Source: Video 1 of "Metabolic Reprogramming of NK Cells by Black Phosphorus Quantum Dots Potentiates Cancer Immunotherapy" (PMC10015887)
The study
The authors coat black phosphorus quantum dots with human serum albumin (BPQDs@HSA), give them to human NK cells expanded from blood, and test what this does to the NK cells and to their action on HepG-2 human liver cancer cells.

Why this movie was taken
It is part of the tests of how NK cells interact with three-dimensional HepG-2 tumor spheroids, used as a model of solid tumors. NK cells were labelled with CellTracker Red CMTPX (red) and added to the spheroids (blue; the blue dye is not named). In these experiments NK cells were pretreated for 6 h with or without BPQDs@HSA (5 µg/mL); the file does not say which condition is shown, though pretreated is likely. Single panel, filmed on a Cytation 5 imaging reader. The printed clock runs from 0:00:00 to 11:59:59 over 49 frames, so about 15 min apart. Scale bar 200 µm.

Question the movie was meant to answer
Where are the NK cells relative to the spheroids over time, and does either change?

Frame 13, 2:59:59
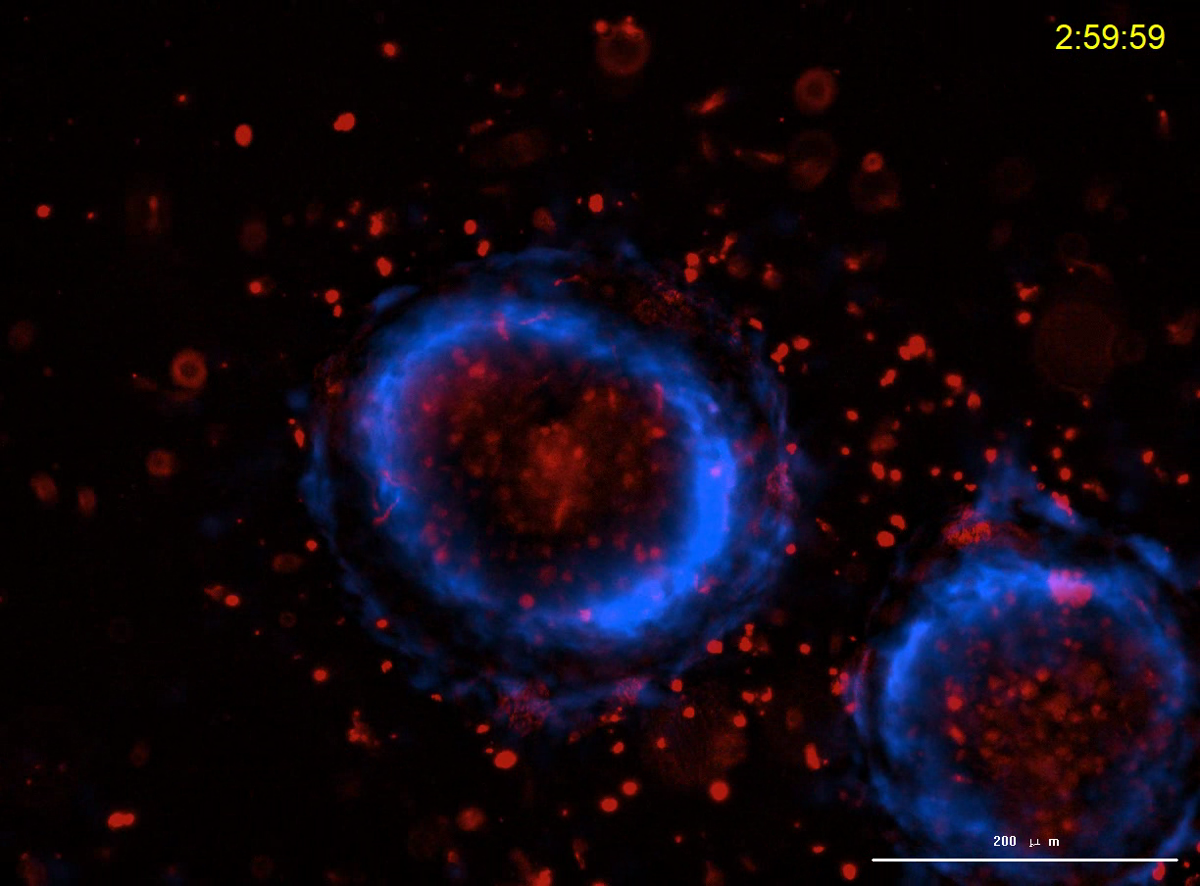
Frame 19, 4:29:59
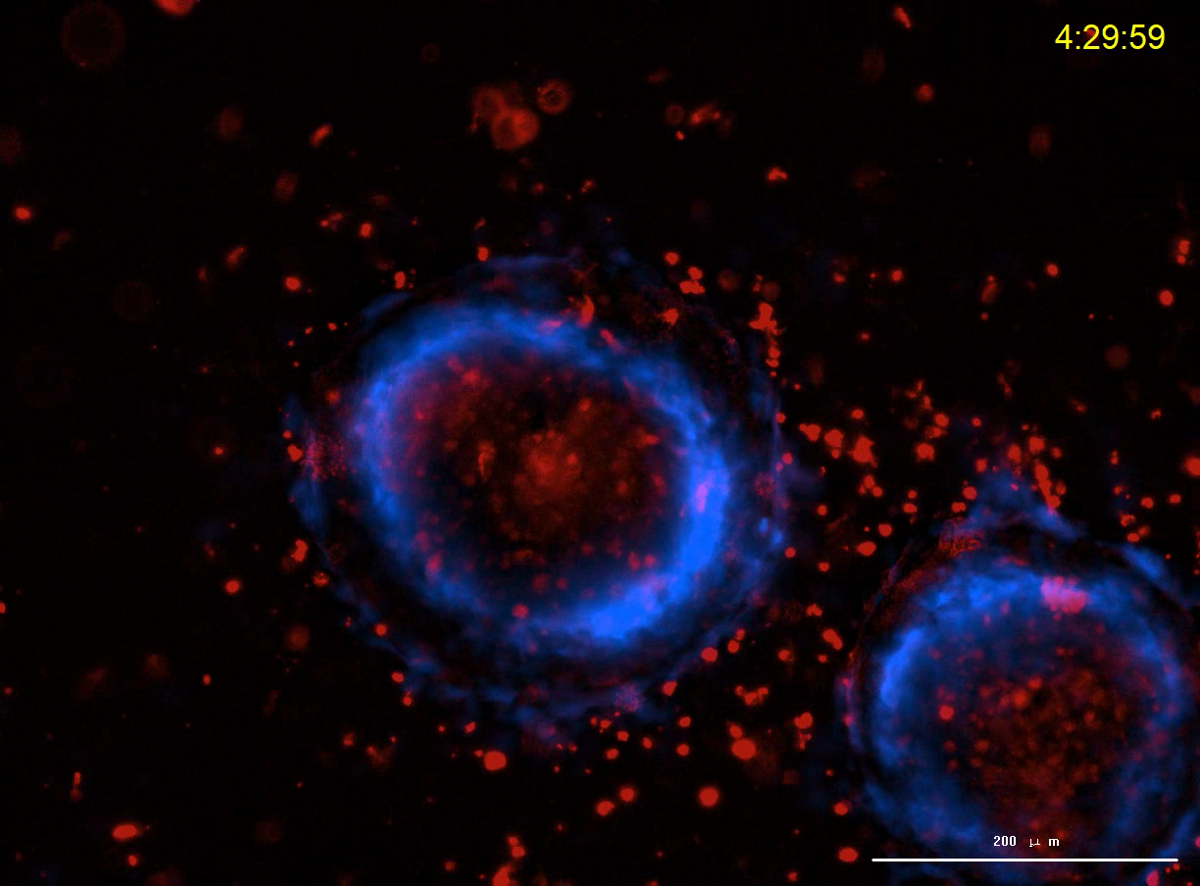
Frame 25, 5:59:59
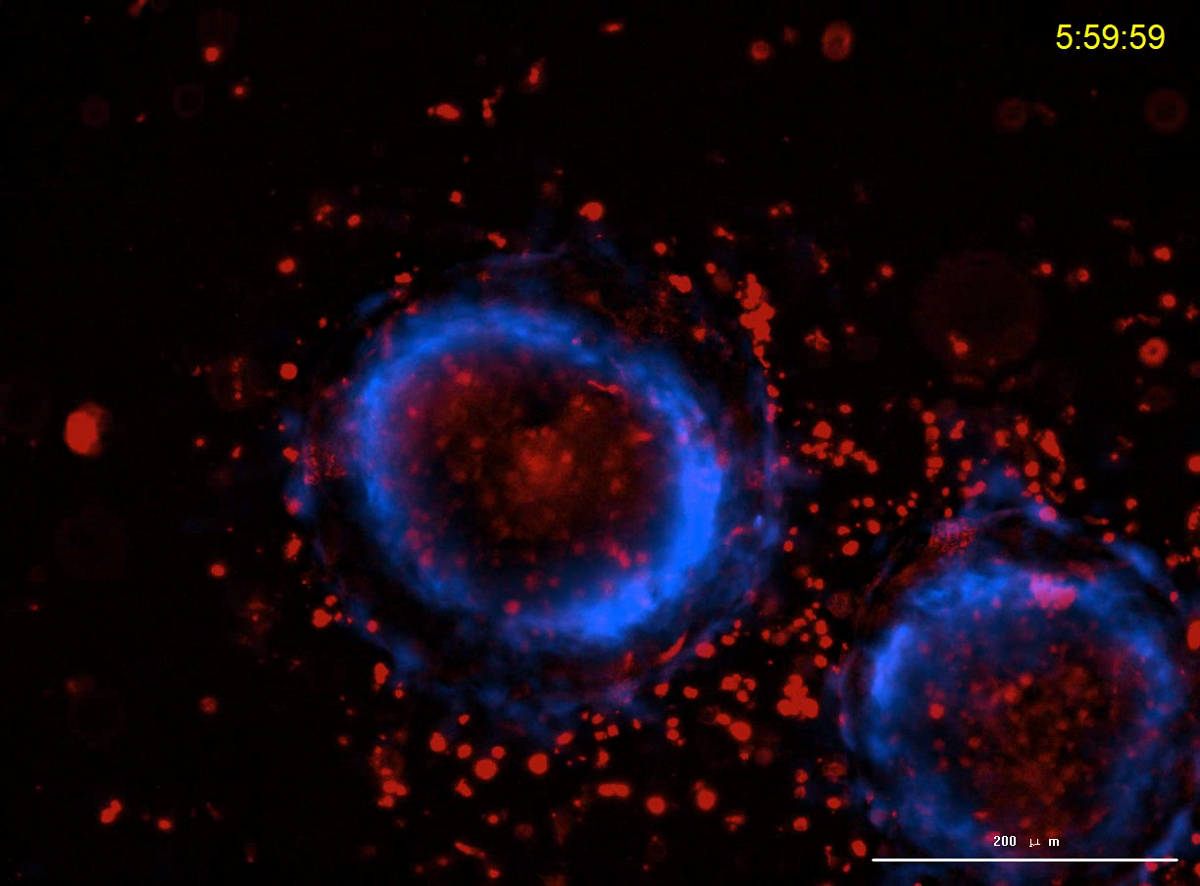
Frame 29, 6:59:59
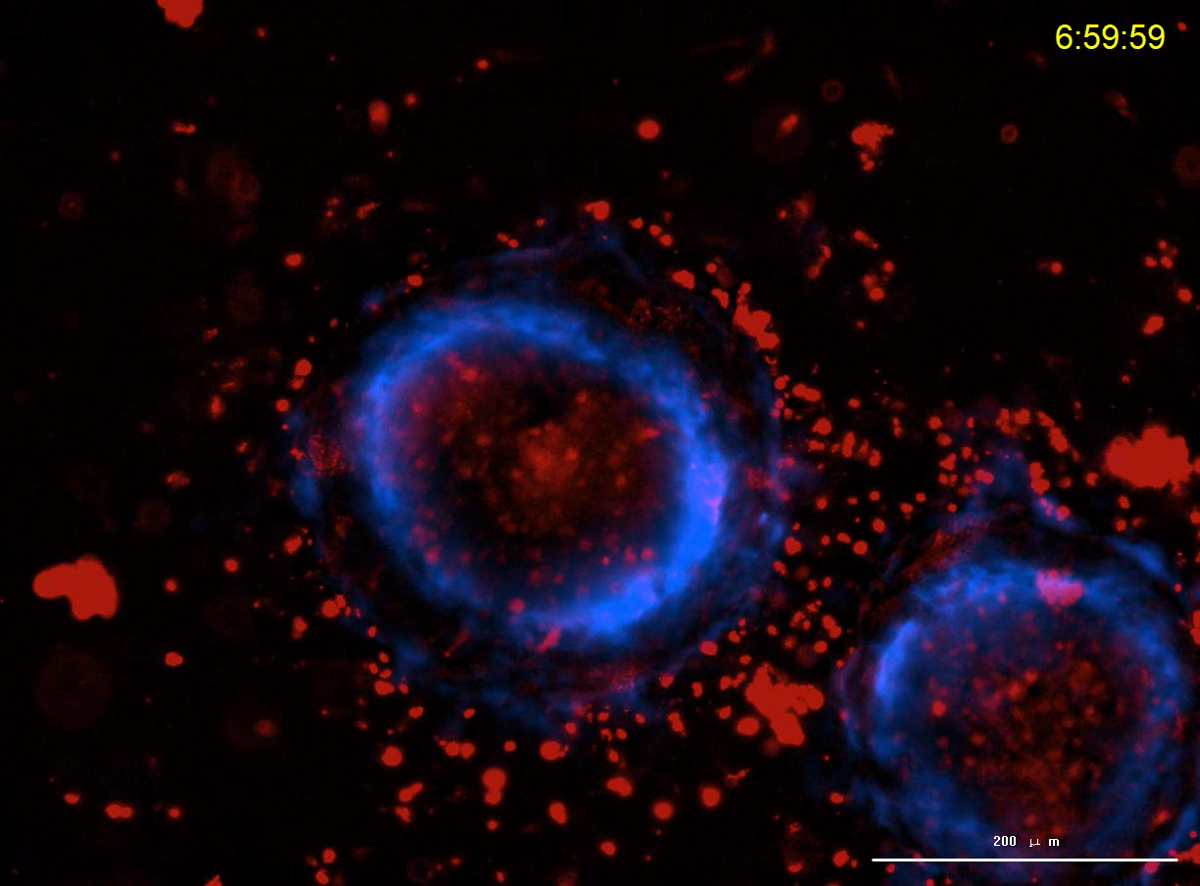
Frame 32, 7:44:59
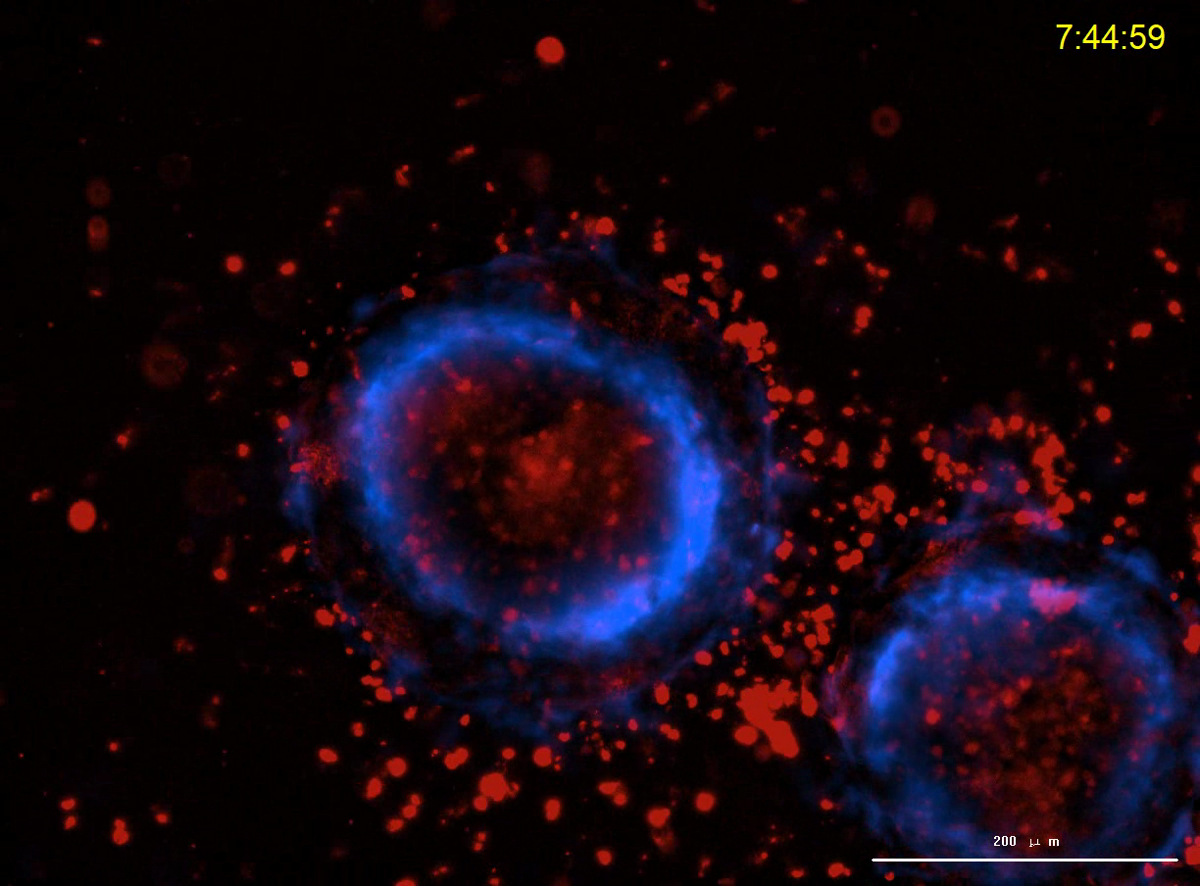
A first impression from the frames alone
NK cells stop in a halo beside the tumors, many without visible contact, while distant cells keep relocating. Many rounded NK cells in the gap and under the larger spheroid hold their places although no tumor dye is seen touching them, and cells farther out take new positions at almost every time point. If simple settling were the cause, distant cells should also come to rest. A guess is a sticky footprint around each spheroid: liver-type cells are known to secrete adhesive matrix proteins such as fibronectin, and NK integrins could grip a deposit too thin to carry the tumor dye. Soluble stop signals, unlabelled tumor processes, a curved well floor or contact hidden at another depth are alternatives.

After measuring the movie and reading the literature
Passing NK cells stay mostly near tumor balls
In one film of two lab-grown tumor balls, immune cells turned up almost as often far away as nearby, but 20% of lone newcomers within 50 micrometres stayed an hour or more against 3% of those beyond 100, mostly with no visible tumor dye beside them; what holds them is untested.

Do NK cells gather beside these tumors because they arrive there more often, or because they stay? In this one field, staying matters more. Density within 15 µm rises from 3 to 24 cells per 10^4 µm² in 12 h, but only from 1.1 to 1.6 beyond 150 µm. Cells seen for one frame are 1.8 times commoner near the tumor than far away; cells that last an hour are 28 times commoner (100 of 312 new tracks versus 11 of 297).

Crowding does not explain this. Among newcomers with no neighbour within 20 µm, 43 of 211 last an hour within 50 µm and 12 of 353 beyond 100 µm. The difference survives a block bootstrap, four dwell cut-offs and separation by spheroid side, and exceeds a displaced-site control. Of 53 such captured cells at 25-100 µm, 50 had no detectable blue within 10 µm.

Evidence against a simple tumor footprint comes next. The zone is graded and widens. In frames 37-44 the near-far difference is not significant (2/19 versus 4/59). A single point between the spheroids predicts capture slightly better than distance to the tumor edge, although edge distance keeps a small effect when both are used. Still water between two obstacles therefore remains a serious rival. The effect is also present away from the gap, at top-left (9/78 versus 2/112) and bottom-left (16/66 versus 4/91), which favors the tumors themselves. Held cells leave at similar rates at all distances.

What holds the cells is untested. Uniform settling fails, since the far field never fills and the Methods give confocal dishes. Tumor-derived material is my preferred cause at 0.4. Dim outgrowth, other depths, clumping and soluble signals remain. Fibronectin and integrins are a guess. Distant cells are not seen to relocate: at 15-min spacing they are replaced, and many are defocused.

Video 2 shows no growing halo; dwell is raised mainly within 30 µm, in a differently seeded and fading movie. No control is filmed, so nothing is attributable to the quantum dots.

The paper reports accumulation around spheroids and later dispersal within them; Figures 2E and 2F show penetration, not a halo. Peripheral NK retention is known (PMC4422268), as are random arrival then accumulation for T cells (PMC9166723) and long NK arrest (PMC3945532). What remains new is one example of capture measured outside the tumor edge.

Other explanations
1. Still water or pooling between large obstacles (physical shelter from stage motion or convection), 0.3. For: the single point in the gap predicts capture as well as edge distance (also density); the halo is lopsided; far floor never fills. Against: top-left, away from the gap, still shows 9/78 versus 2/112, and bottom-left 16/66 versus 4/91; far streaks share little direction (R = 0.15). Not excluded.
2. Tumor processes or cells invisible in this dye, or contact at another depth, 0.2 (overlaps the main explanation). For: Figure 2E labels the blue of this assay Hoechst, which would not show processes; blue fringes and haze at high gain; weak positive blue-capture correlation at 60-150 µm (rho 0.28-0.36). Against: 50 of 53 without local blue; no positive relation at 10-60 µm.
3. NK-NK clumping, contributory: neighbours raise lasting in several bins, e.g. 0.46 of 69 versus 0.16 of 31 at 0-15 µm, frames 13-24. Not sole cause, as lone newcomers show the gradient.
4. Soluble stop signal or chemokine, 0.1. The paper links CXCR3/CXCL10 to penetration. Untested here.
5. Uniform settling or curved floor, below 0.05: far field does not fill in or out of focus (median 4.2→4.8); Methods give 35-mm confocal dishes.
6. Registration, crowding or focus artefact, below 0.05.

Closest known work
Nearest: PMC4422268 (opened). Human NK cells with cervical cancer spheroids; most stay at the periphery and few infiltrate. Same: peripheral accumulation. Differs: 96-well format, 24-48 h, proliferation there, no dwell-versus-distance map.
PMC9166723 (opened passages). T cells reach spheroids at random, without attraction, then accumulate on them by positive feedback. Same: arrival and retention separated. Differs: T cells in gel, antigen-dependent, held on the spheroid.
PMC7669268 (opened passages). T cells swarm by CCL3/CCL4, with directed migration; no such directed approach was measured here.
PMC3945532 and PMC6650390 (opened passages). NK cells often spend long periods arrested, also on fibronectin-coated glass; arrest itself is ordinary.
PMC12520373 (keyword passages only): no comparable passage found.
Left as new: in one field, raised capture of lone NK cells up to about 75-100 µm outside the tumor edge. I found no such map in 10 searches of openly licensed papers.

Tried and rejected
Crowding as cause of dwell: rejected by lone-newcomer and displaced-site tests. Defocus as whole cause: gradient remains in sharp cells. Far cells settled out of focus: far median flat. Common flow direction: weak. Choice of dwell cut-off and spatial clustering: effect survives. NOT rejected: single pooling point versus tumor edge; it fits slightly better alone and about equally for density (0.40 versus 0.37). Dropped from my first draft: a '100-fold' fall in lasting cells, true only of frames 13-24; pooled it is 28-fold.

